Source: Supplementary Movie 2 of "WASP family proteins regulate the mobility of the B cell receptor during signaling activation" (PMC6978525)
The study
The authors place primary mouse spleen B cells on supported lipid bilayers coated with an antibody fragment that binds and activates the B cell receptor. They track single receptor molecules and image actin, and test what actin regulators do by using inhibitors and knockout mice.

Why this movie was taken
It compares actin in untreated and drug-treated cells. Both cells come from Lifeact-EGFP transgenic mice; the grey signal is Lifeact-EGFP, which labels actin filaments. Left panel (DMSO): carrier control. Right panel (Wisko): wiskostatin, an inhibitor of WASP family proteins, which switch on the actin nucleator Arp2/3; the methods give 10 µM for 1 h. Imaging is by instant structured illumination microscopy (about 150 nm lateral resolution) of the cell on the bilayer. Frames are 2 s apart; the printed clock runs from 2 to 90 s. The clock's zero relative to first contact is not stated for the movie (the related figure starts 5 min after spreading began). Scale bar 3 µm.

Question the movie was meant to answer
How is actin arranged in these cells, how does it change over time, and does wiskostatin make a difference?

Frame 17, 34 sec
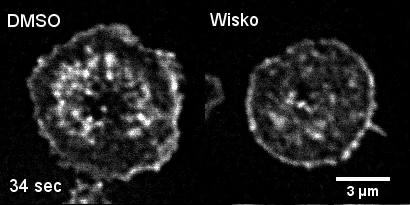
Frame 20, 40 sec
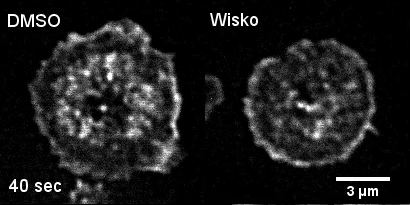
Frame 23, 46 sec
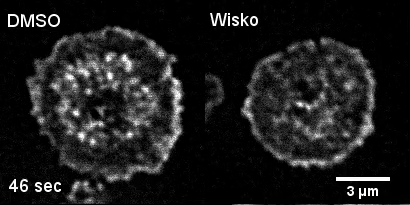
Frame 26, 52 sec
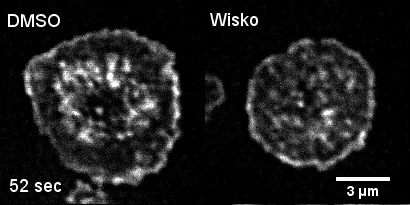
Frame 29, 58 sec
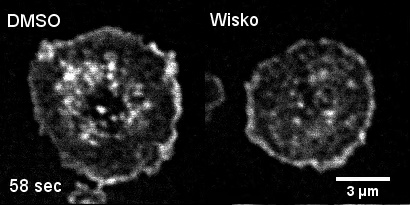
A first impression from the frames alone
A fixed actin site in the cleared centre alternates between a compact bright focus and a dim or branched form, about three times at roughly 18-20 s spacing. Seen: a focus appears here at 32 s and is compact and bright at about 36-40 s. It is dim and V-shaped at 42-48 s, compact and very bright at 54-58 s, branched into streaks at 62-68 s, a bright bar at 74-78 s, and a branched or hooked cluster at 82-90 s. By eye its position shifts by only a few tenths of a micrometre. The notes describe each dimming and re-brightening separately but do not join them into one repeating site. Established: cortical actin in other immune cells can behave as an excitable system with cycles of tens of seconds. Inference: an anchored nucleation site, for example at a receptor cluster or an antigen uptake site, may fire repeatedly, each burst branching outward and then collapsing. Only three bright phases are seen, and vertical movement of a small structure through the focal plane could look similar.

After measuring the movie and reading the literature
One central actin spot brightens three times
In one untreated B cell, a single actin spot in the otherwise actin-poor centre of the contact zone stayed in place for about a minute and brightened three times roughly 18 to 20 seconds apart, but one spot in one cell cannot show whether this is a real rhythm or ordinary irregular turnover of actin.

One site in one control cell, three bright phases: that is the whole count. Tests that would settle the cause (a second control cell, receptor, clathrin or Arp2/3 markers, a z-stack) cannot be run on this material.

The spot is real. A compact actin focus appears in the actin-poor centre at about 30-32 s and is followed without a break to the end, wandering about 0.3 um. It is one structure brightening and dimming; only at 66 s are there two local maxima. Intensity peaks broadly at 38-44 s, then at 58 and 76 s, each higher than the last while the interior fades; normalising to the interior leaves the bursts intact.

The shape half is weaker. The spot smears into a wedge after the first two bursts, but is compact and dim at 50-52 s, and the third burst is a bar. Brightness and spread hardly correlate (-0.22). From about 62 s streaks join it to actin below.

The rhythm is not shown. Over the whole movie the 18 s recurrence falls from 0.40 to 0.28 when the measuring circle moves one pixel, 7 of 56 other foci match its placement median, and a chance match among 33 foci has probability 0.34-0.93. It also fades with a larger circle. Three other foci have three or more prominent peaks, and when the spot's own maximum is followed, only its second and third peaks pass the same cut. In its favour, in frames 16-45 alone no other focus of 49 matches it, and the corrected chance is 0.05 or less; but the site and window were chosen because of the event. The test misses most injected oscillations, so it cannot show that other sites lack a rhythm.

Whole-cell focus change is unlikely: other foci on average move oppositely (r = -0.44). A local height change is untested.

The source paper calls foci highly dynamic and measures flow; Fig. 7a spans only 9 s. The nearest paper, PMC6917489, shows B-cell foci that appear stochastically and interconvert with fibres. Repeating actin foci are known in Dictyostelium at about 10 s and podosomes at about 400 s. What could be new is the repeat at one fixed central site in a B cell.

Verdict: a persistent, fluctuating central focus is seen; a clock and its cause are unproven. Irregular turnover of a node in the known foci-and-fibre network is the likeliest reading.

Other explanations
1. Anchored excitable or oscillating nucleation site, e.g. at a receptor cluster or uptake site (about 20%). For: fixed position, intervals about 18-20 s, 0 of 49 others match in frames 16-45, possible weak bump at 20 s; excitable actin known elsewhere. Against: three cycles, post hoc site and window, placement and aperture dependence; no marker.
2. Small structure moving vertically through the focal plane (about 10%). For: single plane, 350 nm axial resolution, height never measured. Against only whole-cell drift: sharpness r = -0.30, interior 0.14, edge -0.28 over frames 16-45; mean of 27 other foci r = -0.44, though single foci range from -0.47 to 0.55. Local height change is untested.
3. Different foci passing through (about 2%). Against: unbroken track, one maximum except at 66 s.
4. Bleaching, gain or splice artefact (<1%). Against: interior fades while the site rises; no identical successive frames.
Variant of the best explanation: alternation with the node about 0.8 um below (zero-lag r = -0.32, +0.52 at 8 s lag); 30 frames, significance untested.

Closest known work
NEAREST: PMC6917489 (opened): Lifeact in primary mouse B cells; Arp2/3 foci and formin fibres appear stochastically, merge, split and interconvert; fibres emanate from foci; foci transiently associate with antigen. Same cell, probe and shape changes. Left as possibly new: three bursts at one fixed site in the cleared centre; not in the passages read.
PMC6599028 (opened): central invadosome-like actin patches at antigen extraction sites, partly with clathrin; whole-cell myosin pulses every 170 s on soft gel.
PMC8236648 (opened): stable central actin foci in germinal-centre B cells; lifetime, not rhythm.
PMC10715734 (opened): centripetal inner foci around an actin-poor centre in splenic B cells.
PMC10202956 (opened): single podosomes oscillate in actin, about 400 s; other cells, much slower.
PMC11378572 (opened): mast-cell cortical waves (39-68 s after drug recovery); collective, not an isolated focus.
PMC4758609 (opened): Dictyostelium peripheral actin oscillators at about 10 s; closest in kind, different organism and place.
PMC4355629, PMC12936205 (opened): T-cell WASP foci and synaptic actin waves; no fixed-site repeat in passages read.

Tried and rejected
Earlier claim that no other site matches over the whole movie: withdrawn, it held only for one hand-placed centre. Grid of interior sites at 5 px: 13% have equal or higher periodic power, 5.6% an equal or higher autocorrelation peak; only 0.5% combine that power with a 16-22 s period; for frames 14-45, 18% and 8%. At 11 px the best period is 32 s, not 19 s. Frames 1-30: 7 of 28 control and 12 of 23 wiskostatin foci equal or exceed the site. Injection control: insensitive. Wiskostatin central spot: autocorrelation 0.07, peaks at 22 and 72 s. Whole-cell focus and global intensity rejected as causes. Pure inward redistribution not supported: core-ring r = 0.14, core-total signal r = 0.79, though total includes the core.

